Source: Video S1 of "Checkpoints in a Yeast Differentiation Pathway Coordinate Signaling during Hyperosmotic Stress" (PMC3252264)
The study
The authors use budding yeast, Saccharomyces cerevisiae, to ask how cells handle two signals, mating pheromone (α factor) and hyperosmotic stress (added salt or sorbitol), whose MAP kinase pathways share components. They compare cells given pheromone alone with cells given pheromone plus osmolyte.

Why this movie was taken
It is the pheromone-only condition, without added salt, of a three-movie set; the other two add 0.5 M or 0.75 M KCl. MATa cells (the strain is not named for the movie; probably wild type) were briefly sonicated to disperse them and placed on a slide coated with synthetic dextrose medium, 2% agar and 100 µM α factor. Single panel, greyscale differential interference contrast (DIC), 60× objective; no fluorescent marker is shown. One frame every 15 min, with the time printed top left, from 15 to 300 min (20 frames). No scale bar is given. In the matching figure, cells were scored for buds and for mating projections (shmoos).

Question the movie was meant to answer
How do cell shape and budding change, if at all, during exposure to α factor alone, and when?

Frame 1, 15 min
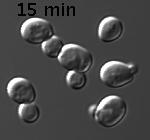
These are haploid MATa budding yeast, each deciding between dividing and mating. α factor binds the receptor Ste2, and the freed Gβγ recruits the scaffold Ste5 and drives the Ste11-Ste7-Fus3/Kss1 MAP kinase cascade. From other work, Fus3 acts through Far1 to block G1 cyclin-Cdk1 and hold cells before Start, while polarised Cdc42 and actin redirect wall growth into a mating projection. Cells already past Start are largely refractory and normally finish the cycle first. The osmostress (Hog1) pathway shares Ste11 and other parts, so this salt-free run gives the baseline timing.

At 15 min the population is still asynchronous, and its shapes mostly record where each cell was in the cycle when pheromone arrived. One cell is unbudded and smoothly oval, so probably in G1 and the best placed to arrest directly. Two others carry tiny buds, one at the tip of a tapered cell and one slightly out of focus on the flank of its mother, which suggests they passed Start recently. The remaining mothers bear medium to large round buds, joined at narrow necks, and should be further through the cycle. The small cell wedged between two larger ones is probably the bud of one of them, though DIC cannot show which. No cell has a clear shmoo; the small knob on the tapered cell looks more like a bud, but its later growth must decide.

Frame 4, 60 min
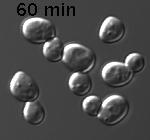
The population is splitting according to cell-cycle position. The two cells that had just started budding carry on: each tiny bud grows into a medium, round one, so the knob on the tapered cell was a bud. This fits cells past Start, whose Cdk activity is known to dampen pheromone signalling, and they keep sending secretion into the bud.

The cell that was unbudded at 15 min makes no bud. It enlarges slightly and, by 45 to 60 min, narrows at one end into a pear shape, as expected if Far1 holds it in G1 while Cdc42 and actin begin to focus wall growth. The mother in the isolated pair likewise becomes pointed at the pole away from its bud, and the bud tapers toward the mother. That pair has probably divided and entered G1 still attached, though DIC cannot show septation. The small wedged cell also has a narrowed end. These are early, broad shmoo-like tapers, and no new bud has appeared.

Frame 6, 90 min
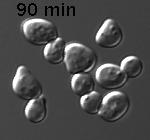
Cells held in G1 now turn broad polarity into focused growth. In the isolated pair, the mother's blunt taper becomes a distinct projection with a shoulder by 90 min, a recognisable shmoo. Its former bud puts out a small tip beside their contact, supporting the earlier inference that the two have divided. The unbudded cell sharpens into a cone, and the wedged cell's narrowed end becomes a rounded knob that merges broadly with the body, more like a projection than a necked bud. Probably Cdc42 has settled into a single patch at each site, where actin cables deliver wall-building secretion.

The small cell beside the lowest mother, round at 60 min, bulges at one side by 90 min, so its response begins later, probably after finishing division. The two late-budding pairs lag: their buds enlarge slightly but stay round, although the large central mother is becoming angular near its bud. Projections point in different directions, as expected in uniform α factor, and no new bud is evident.

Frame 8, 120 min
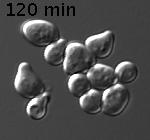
Polarised growth continues at the sites already chosen, and the response is spreading to cells that lagged. In the isolated pair, the mother's projection becomes longer with a rounded tip, and its former bud extends its small tip into a clear projection. The wedged cell's knob lengthens too, and the unbudded cell draws its cone into an asymmetric point. This persistence probably reflects a stable Cdc42 patch that keeps receiving secretion while Far1 holds the cells in G1.

The lowest mother, rounded at 90 min, raises a blunt shoulder by 105 min that persists, suggesting that it too has divided and begun responding. In the two late pairs the mothers become more angular, while their buds stay round. The right-hand bud sits less deeply against its mother, compatible with separation but not proof of it. The upper-left cell remains a smooth oval, so responses are still uneven. Cells have packed closer, probably by passive drift, since yeast cannot crawl. No new bud is clear.

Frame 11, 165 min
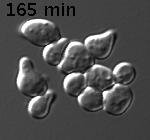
Pheromone-driven growth now reaches the cells that were late in the cycle, consistent with arrest taking hold as each cell finishes division. The large central mother, only angular before, pushes out one corner from 135 min and draws it into a pointed projection between its neighbours by 165 min. This suggests it has divided and returned to G1, although DIC shows no septum. The lowest mother's broad shoulder sharpens into a distinct bump, as does its small neighbour's bulge, probably as Cdc42 concentrates there.

The early responders keep extending their original projections: the isolated mother's becomes finger-like, and those of its former bud, the wedged cell and the unbudded cell lengthen. Their bodies change less than their tips, consistent with secretion staying focused there. The two former late buds remain round, perhaps because these small daughters are slower to polarise or have not separated. The upper-left cell tapers only slightly at its ends. No new bud is evident, so arrest appears to hold.

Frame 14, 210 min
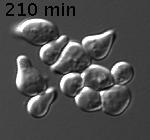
The slowest cell joins the response while the early shmoos stop lengthening. The upper-left cell, which only tapered at 165 min, grows out its free end, so that by 195 to 210 min it has a pointed projection, partly out of focus and so perhaps angled out of the focal plane. Its delay probably reflects a late return to G1 or slow commitment to one Cdc42 site. The large central mother lengthens its projection steadily along the same axis, and the mother between the two round cells becomes more angular, with a corner against its left neighbour.

Among early responders, the wedged cell's projection lengthens modestly and the cone-shaped cell barely changes. The isolated mother's projection advanced at nearly every earlier step but almost stops at about 180 min, while its base widens. Secretion there may be spreading around the tip or slowing. A blurred smudge beside that mother's flank, present since about 135 min, is fading by 210 min; it may be an out-of-focus bulge or loose material, so it is weak evidence for a second site.

The lowest mother's bump broadens rather than extending, and both former buds stay mostly round. No new bud is evident, consistent with continued arrest.

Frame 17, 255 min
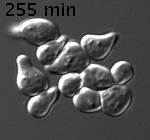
Growth is now concentrated in the cells that responded late, while the early shmoos have reached a plateau. The upper-left cell extends its projection clearly by 240 min and little more by 255, though its tip is out of focus, so its length is uncertain. The large central mother draws its projection into a narrower, longer tip, consistent with secretion still focused on one Cdc42 patch.

The isolated mother's projection does not measurably lengthen. The smudge beside its flank is gone, but the flank facing the central mother, rounded at 225 min, is straightening by 240 to 255 min, so this cell is still remodelling its side wall. The former bud beside it lengthens only slightly. Between 240 and 255 min the cone-shaped cell's point swings aside; its far side turns too, so the cell has more likely rotated than moved its Cdc42 patch.

The lowest mother looks strongly pitted at 225 min and ordinary again at 240, a reversible change, perhaps of its vacuole or water content. It stays blunt, and both former late buds remain mostly round, so polarisation is still uneven. No new bud is evident after more than four hours, consistent with continued G1 arrest and no visible recovery from pheromone.

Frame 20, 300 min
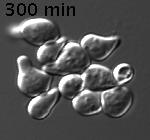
The arrested cells keep reshaping around their polarity sites rather than re-entering the cycle. The large central mother refines its projection into a slightly longer finger, whose tip comes up against the isolated mother by 285 to 300 min. The isolated mother's flank forms a broad corner there, distinct by 270 min and still present at 300, after its first projection stopped lengthening. This could be a second growth site, since second projections form after about six hours of high pheromone in other work (PMC2586657), or pressing by the neighbour. The cone-shaped cell's point keeps swinging together with its body, which fits passive rotation better than a shifted Cdc42 patch, though a small bend may be added.

The right-hand former bud suddenly looks hollow at 300 min and is about a fifth narrower than at 285. Its angular neighbour looks strongly pitted at 285 min but largely normal at 300, with its corner drawn out further, so such episodes can reverse. The hollow cell may be dying, as α factor can kill cells at very high doses in other work (PMC6010521), or may have lost water briefly; with no later frame, its fate is open.

No new bud is evident, so pheromone alone appears to sustain G1 arrest for five hours, with shmoos arising asynchronously and a few cells remaining blunt or round.

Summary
Α factor makes MATa yeast stop dividing and prepare to mate. From other work, the Ste2/Gβγ signal through Ste5 and Ste11-Ste7-Fus3/Kss1 blocks Start via Far1, while Cdc42 and actin focus wall growth into a shmoo. Cells past Start finish their cycle and arrest in the next G1 (PMC3352082). At 15 min the population was mixed: one isolated unbudded cell and mothers with tiny to medium buds. The tiny buds kept growing to 60 min. The unbudded cell and the isolated pair tapered by 45–60 min, and projections were distinct by about 90 min. Later responders followed: the large central mother from 135 min, the upper-left cell by 195–210 min. The isolated mother's early projection almost stopped lengthening at about 180 min. At 300 min six of eleven cells have clear projections, three are blunt or angular and two are mostly round, one of these hollow and shrunken. Cell-cycle position explains only part of the delay: the lowest mother's initially tiny bud bulged by 90 min, before the central mother, whose bud was already larger.

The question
Under α factor alone, existing buds mature, no new bud is evident through 300 min, and cells elongate into shmoos asynchronously. Tapering begins at 45–60 min, distinct projections appear by 90 min, and late cells respond at 135–210 min. The movie answers the shape question clearly for this small group: compare 15, 90, 165, 210 and 300 min. It answers the budding question well but not completely, since a bud hidden above or below the focal plane could be missed. A new bud is easily seen in the companion 0.5 M KCl movie, where an unbudded cell buds at 75 min; narrow projections there appear only at about 165–195 min. G1 arrest, signalling and septation are inferred, not seen. With eleven cells at the end and no pheromone-free control here, it cannot give population rates, and the few cells in the salt movies make that comparison only suggestive.

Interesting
1. The small cell beside the lowest mother bulges at 90–165 min but is smoother by 300 min, and the mother's bump also stays blunt. Their polarity sites may be unstable; rotation or crowding could mimic this. Moderate confidence. Test: image Bem1-GFP or Spa2-GFP in z-stacks.

2. The isolated mother's flank straightens from 240 min and forms a broad corner by 270, about an hour after its first projection stops lengthening. Cdc42 may form a second site, as at high pheromone in other work (PMC2586657). Low to moderate confidence, because the central mother's tip presses close to the corner. The cone-shaped cell's turning tip is not good evidence for relocation, since the whole outline turns about 20° between 240 and 300 min. Test: track polarity markers in separated cells across α factor doses.

3. Single cells turn pitted or hollow: the lowest mother at 225 min and the angular cell at 285, both ordinary one frame later, then the right-hand former bud at 300, which also narrows by about a fifth. A cell in the 0.5 M KCl movie stays pitted from 210 to 255 min and then clears. These may be brief losses of water or vacuole changes, so the last cell need not be dying. Moderate confidence in the appearance, low in the cause. Test: image every minute with a vacuole dye and propidium iodide.

